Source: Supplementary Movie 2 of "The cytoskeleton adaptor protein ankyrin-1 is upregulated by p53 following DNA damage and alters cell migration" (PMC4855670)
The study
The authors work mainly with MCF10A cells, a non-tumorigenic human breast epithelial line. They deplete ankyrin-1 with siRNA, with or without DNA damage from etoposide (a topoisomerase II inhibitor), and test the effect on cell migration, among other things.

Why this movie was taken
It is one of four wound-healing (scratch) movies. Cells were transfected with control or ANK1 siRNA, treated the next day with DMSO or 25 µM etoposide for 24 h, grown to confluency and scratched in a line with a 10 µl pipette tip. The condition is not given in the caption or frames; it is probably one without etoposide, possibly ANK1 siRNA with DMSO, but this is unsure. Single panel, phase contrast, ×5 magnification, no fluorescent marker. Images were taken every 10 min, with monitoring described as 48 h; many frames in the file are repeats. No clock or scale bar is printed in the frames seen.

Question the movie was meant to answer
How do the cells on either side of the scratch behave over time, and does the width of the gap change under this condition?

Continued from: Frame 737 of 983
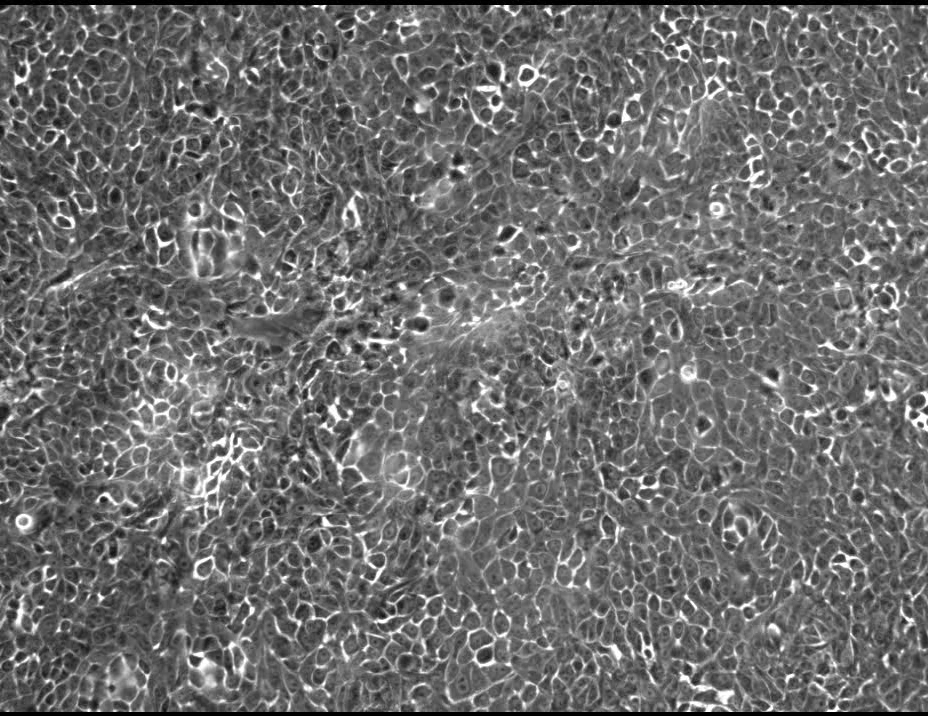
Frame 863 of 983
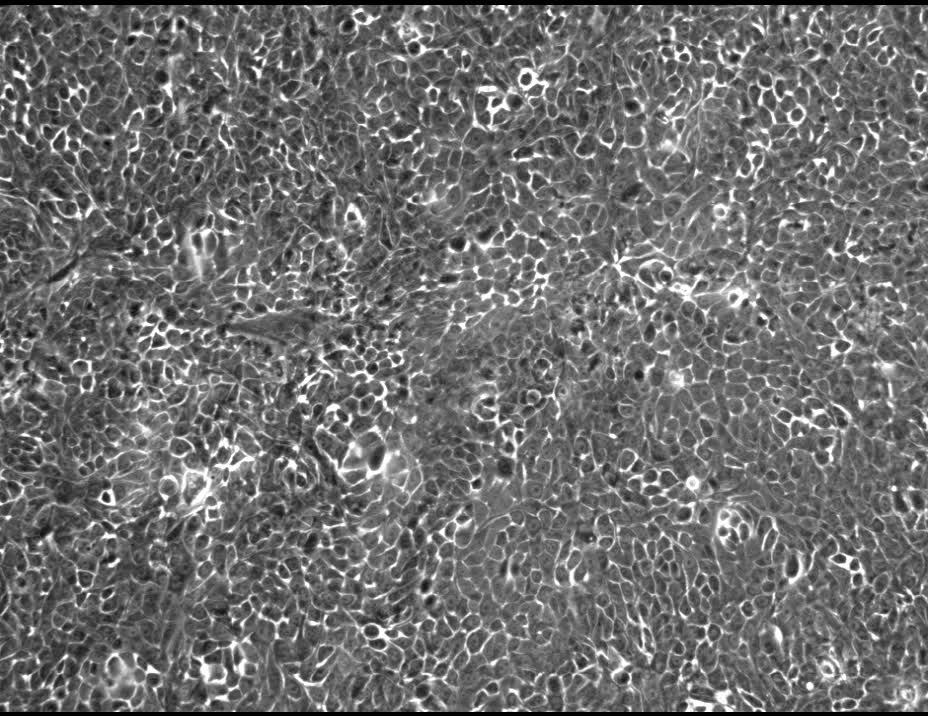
The closed sheet is packing into a denser epithelium, as division and neighbour rearrangement go on without net migration. The stretched cells I described at the middle of the old wound have largely given way to compact polygons with bright borders, and small, tightly packed cells now fill the area beneath the inner end of the left seam. Just above the central seam, two bright, round, touching cells appeared briefly and were soon replaced by darker, flatter ones, as expected for a division.

Repair remains uneven. The smooth cell or patch in the left seam persists, and at the right seam cell borders have converged on one bright point and stayed there, perhaps pulled by local contraction or around a cell being lost.

Crowding probably also drives lifting. Raised patches at far left softened, but below the left seam the cells around a long-standing smooth oval patch gained thick halos, and one broad cell within the patch has darkened and drawn in, perhaps entering mitosis. A compact cluster stands out farther right. Trapped fluid or cell-in-cell arrangements could also explain these raised forms. The round cell above the right seam still has not flattened.

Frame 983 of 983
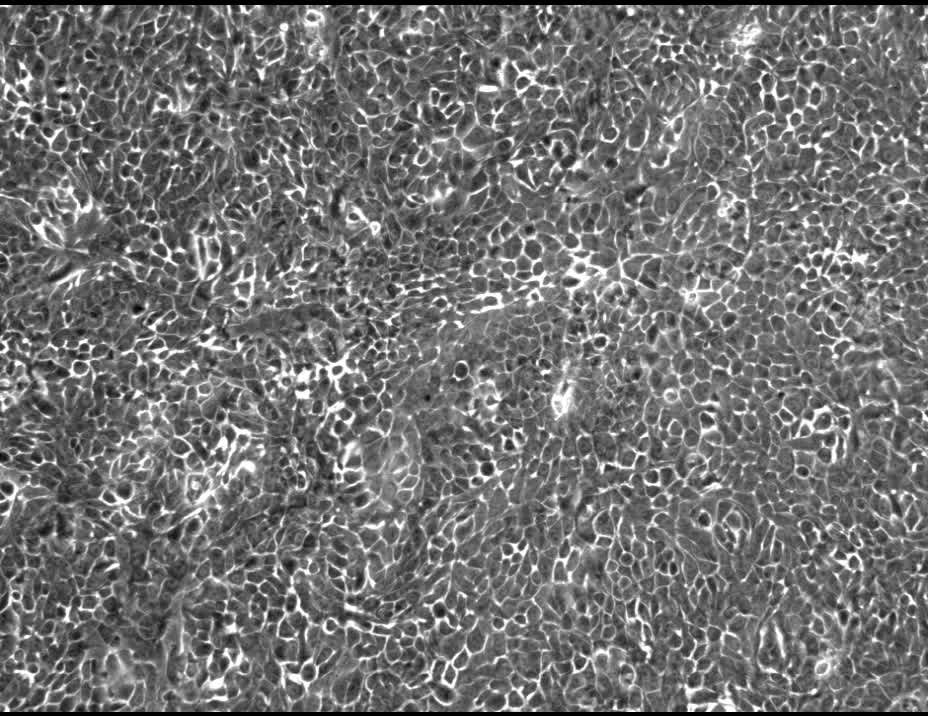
The closed sheet ends the movie still remodelling in place, with no renewed migration. Lifting now looks partly reversible. The compact cluster soon lost its halos but left cells curved around one another, which fits wrapping or crowding more than a lasting fluid pocket. Below the left seam, the cell that had darkened inside the smooth oval patch became compact, apparently gave two dark bodies and flattened, so division best explains it; the patch then regained its earlier smooth look. Elsewhere, strain builds abruptly: a bright, folded patch appeared below the right seam and stayed, and cells at the outer left seam drew into a raised, radiating pucker. Local contraction, extrusion or detachment could explain either.

Scar repair remains incomplete. The smooth patch in the left seam has faded as cell outlines reached it, but cells along the central seam have lined up again, so its recovery was less stable than I suggested. The round cell above the right seam never flattened. It lost its clean outline beside a dark, granular neighbour, then turned irregular and broke into small bright fragments, which favours death, perhaps with engulfment, over a long mitotic arrest that ended in division.

This condition therefore allowed full closure by about the movie's midpoint, and the gap never reopened. Without the matched control, ankyrin-1's effect on speed remains undecided.

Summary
A joined MCF10A sheet, split by scratching, crawled back together and rebuilt a continuous epithelium. The file holds about 288 distinct images, matching 48 h at 10 min. Debris-laden edges started slowly, then extended lamellae; by frame 125 (about 6 h) the gap had lost about a quarter of its area. Cells behind the edges stayed joined and flattened, and rows near the lower front moved several times farther than those deep behind, so collective traction, probably integrin- and actomyosin-based, best explains the advance.

The fronts first touched shortly before frame 245 (12 h), zipped inward from both ends, left one hole by frame 347 (17 h), and sealed between frames 437 and 495 (21–24 h). Pockets with smooth concave rims, perhaps tensed, closed mainly through neighbouring lamellae. After sealing, the seam sank back about two cell widths while rows behind still arrived, compressing the stretched region; migration then nearly ceased, as expected once free edges are lost, though junction formation was not visible.

Stretched cells then divided and rearranged into smaller polygons. Repair stayed uneven: the left seam kept a smooth patch, central cells realigned, and raised or puckered regions came and went through frame 983.

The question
The movie clearly answers how this culture behaves: both sheets migrate collectively, and the gap narrows to complete closure. Frames 1, 289 and 437 show the open wound, sealing from both ends, and the last sliver; frame 495 first shows full closure, and frames 631 and 983 show it holding. Advance was roughly shared on the left, but the lower sheet contributed more on the right.

The study's other scratch movies give context, although their conditions are not labelled either. Movie 1 also has a dense, joined sheet; its wider gap closes by about 17–18 h, and over the first 12 h this movie's gap narrowed at about two-thirds of that rate. In Movies 3 and 4 the cells become large, flat and loosely arranged; Movie 3 still has holes at the end and Movie 4's gap stays mostly open. That split fits no etoposide here and etoposide in Movies 3 and 4, but does not prove it. If this is ANK1 siRNA with DMSO, ankyrin-1 loss spared closure and perhaps slowed it modestly; one field per condition cannot establish a speed difference.

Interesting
First, several cells rounded almost together at the fresh seam, and some became close pairs; a cell of the later stretched fan divided too. Bright, rounded cells also clustered at the new seam in Movie 1. Stretch or release from crowding may promote mitosis; division is likely, its trigger uncertain. H2B and FUCCI imaging, with Piezo1 inhibition and mitomycin C, could separate stretch-triggered mitosis from renewed cycling and test whether division restores density.

Second, the main upper arc stayed smooth and nearly still from about frame 289 to 393 while lamellae and the lower sheet closed the hole, then came down as far as the lower rows rose before closure. A tensed cable may have restrained protrusion and then yielded or contracted, and the seam's later recoil suggests stored tension. I am confident of the sequence, but not its cause. Live actin and myosin reporters, laser cutting of the rim and seam, and traction microscopy could test this; edge damage is an alternative.

Third, after closure, patches lifted, nested or puckered, some reversibly, and one cell stayed round for over a day before fragmenting. Crowding, trapped fluid, extrusion or cell-in-cell structures could explain these; confidence is low. Confocal stacks with membrane and caspase reporters, across seeding densities and ANK1 siRNA versus control, would distinguish them.

